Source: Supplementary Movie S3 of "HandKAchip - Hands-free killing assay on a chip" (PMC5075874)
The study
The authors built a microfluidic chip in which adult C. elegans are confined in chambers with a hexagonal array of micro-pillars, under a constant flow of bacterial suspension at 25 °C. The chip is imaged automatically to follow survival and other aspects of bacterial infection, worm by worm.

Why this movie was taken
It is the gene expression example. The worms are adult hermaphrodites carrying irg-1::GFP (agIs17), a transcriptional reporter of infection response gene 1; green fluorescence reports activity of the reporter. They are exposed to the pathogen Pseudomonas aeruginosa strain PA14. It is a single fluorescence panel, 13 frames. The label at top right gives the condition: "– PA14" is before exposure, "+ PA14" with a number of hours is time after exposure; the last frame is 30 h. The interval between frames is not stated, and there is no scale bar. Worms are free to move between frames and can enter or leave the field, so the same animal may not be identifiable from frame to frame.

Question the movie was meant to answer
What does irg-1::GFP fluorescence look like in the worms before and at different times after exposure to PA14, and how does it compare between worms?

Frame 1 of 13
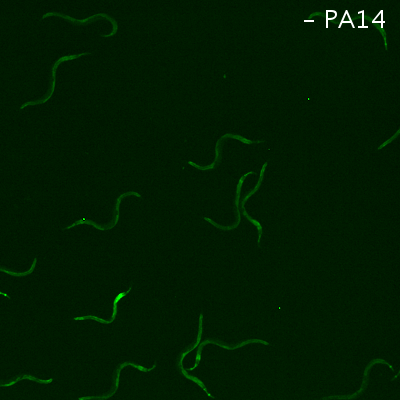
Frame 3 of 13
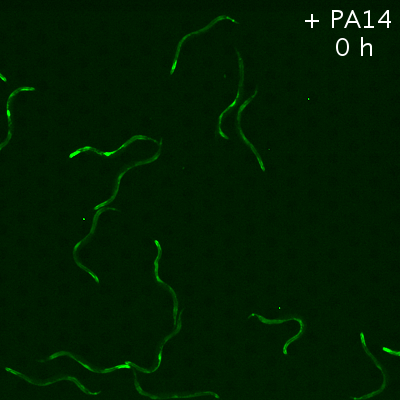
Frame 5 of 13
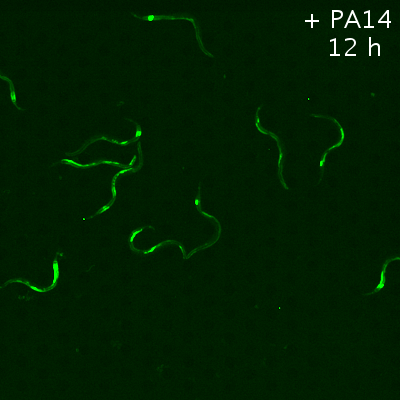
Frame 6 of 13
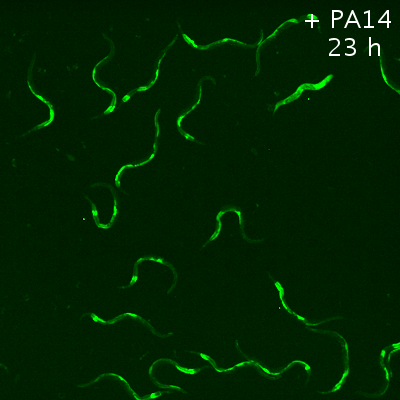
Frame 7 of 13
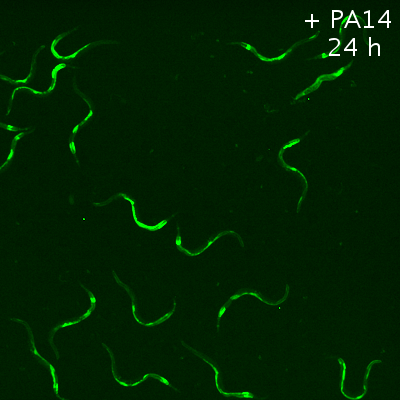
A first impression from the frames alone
The bright end of the worm switches: head and front half glow up to 6 h, then the posterior gut by 12 h. Seen: in frames 3-4 several worms have a bright blunt end and a patch ahead of mid-body, with a dim tapering end; the rise is already beginning before exposure (frame 2). At 12 h most worms show the opposite, with dim blunt ends and a bright segment just ahead of the thin tail. Known: GFP is usually stable over hours, so losing most of the head signal in 6 h is unexpected. The strain's pharyngeal mCherry marker would leak steadily rather than rise and fall. Inference: there may be two separate signals, an early front-end one tied to loading, flow, diet change or autofluorescent contents, and a later posterior one tied to infection. Different worms in view, focus, or changed illumination could also produce it.

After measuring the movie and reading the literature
Worm heads glow early, then go dark
In one chip of worms carrying a green infection-response reporter, heads were brighter than the rear gut in 17 of 18 worms during the first six hours on the pathogen but in none of 8 at twelve hours, when the rear gut was brighter.

The tests that would settle the cause could not be run: non-transgenic worms, zip-2 mutants, a red channel, head-resolved worms on OP50, and tracked individuals are all missing. What follows is one chip and one movie.

Within it the pattern is clear. In frame 1, before PA14, no worm of 8 has a head brighter than its rear gut. In frame 2, still before PA14, 9 of 11 do; at 0 h 11 of 11, at 6 h 6 of 7, at 12 h 0 of 8, at 23 h 0 of 5. Median head signal goes 41, 76, 82, 146, 32, 32; the rear gut stays at 49-58 to 6 h, then 107 and 132. An automatic trace choosing the head by width agrees and finds no bright head in 36 traces from 23 to 30 h, correcting the 40 I gave before. Thin tails are directly visible.

Imaging does not explain it: a hot pixel keeps its value, the pillar lattice does not shift, and head and gut change in opposite directions.

Some measurements go against a clean switch. Two of 11 worms in frame 2 and one of 7 at 6 h are not head-bright; two heads at 12 h are still fairly bright; head signal in frame 1 does not differ clearly from 12 h (P = 0.19). The rear patch exists from the start. The bright zone is about the first 12% of the body, the length of the pharynx, not the front half, and the spots near 40% are not limited to early frames.

The best reading is two signals: a transient head one, already up before PA14, and the known gut response. That the zones follow different time courses is seen; that the early one is reporter activity from handling or food change is inferred. Maturation, marker leak through a changed filter (the strain carries pharyngeal mCherry), other ingested contents, or a changed cohort remain open. The fall is fast for GFP. Labelled PA14 lies in the gut at 6 h, and the glow precedes PA14.

The paper reports only totals per worm, flat to about 5 h and then rising, with flat OP50 totals. Fig. 5A shows bright heads and Fig. 4B dim ones, without comment. No paper I read describes this head transient, but I read passages only, and the original reporter paper was unavailable. The practical point is that whole-worm totals can hide an early non-infection component.

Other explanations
1. Normal young-adult change of the transgene pattern, independent of handling or infection. Cannot be separated from the best reading here; about 0.2.
2. Pharyngeal mCherry marker (agIs17 carries myo-2p::mCherry) leaking into green. For: the zone matches pharynx length. Against: heads dim in frame 1 and from 12 h, exposure constant, faint head in Fig. 4B. An unrecorded filter change is not excluded; about 0.15.
3. Autofluorescent or ingested material. For: medium background makes pillars dark after the switch. Against: glow precedes PA14; PA14-RFP at 6 h fills gut lumen stretches, not heads. Other pre-exposure contents were not tested; about 0.12.
4. Different animals, chamber or cohort. For: worms move, about 30 per chamber, none tracked. Against: 17/18 v 0/8 is very unlikely by chance sampling; lattice locked, though an equivalent position in another chamber would also lock. About 0.1.
5. Head-tail misassignment. Against: whip-like tails visible, width-based assignment agrees. About 0.03.
6. Display scaling, exposure or focus. Against: constant hot pixel; head and gut change in opposite directions. Focus was not measured separately. About 0.03.

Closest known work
Nearest opened: PMC5075874 (source). It shows both patterns in separate figures but does not compare or describe them. What is left as new: the measured time order, with the head rise preceding PA14.
PMC7707567 (opened by passages): same AU133 strain, PA14 12 h, pharyngeal mCherry marker, intestinal ribosome cleavage. Passages read do not describe an early head signal; its images were not viewed.
PMC7244029 (passages): irg-1p::GFP rises with age, measured in intestine; gives agIs17 genotype.
PMC6718572 (passages): ZIP-2 targets rise on dietary restriction; no head pattern.
PMC13675006 (passages): front ring of gut cells specialised for immunity and fasting; no irg-1 and a zone behind the pharynx.
PMC5143455 (passages): ToxA intestinal surveillance; nothing on the head signal.
PMC4985157 (search result only): ilys-3 constitutive in pharynx, dynamic in intestine; different gene.
The original zip-2/irg-1 paper was not available, so prior description of head expression is unchecked.

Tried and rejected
Exposure/display change; stage shift; head-tail confusion; one signal moving from head to tail (posterior patch already in frame 1); ingested PA14 as first source (frame 2 precedes PA14). The mid-front spot as an early-only feature was dropped, since spots there also occur at 12 and 23 h. Not possible: following single worms; fluorescence in other movies.

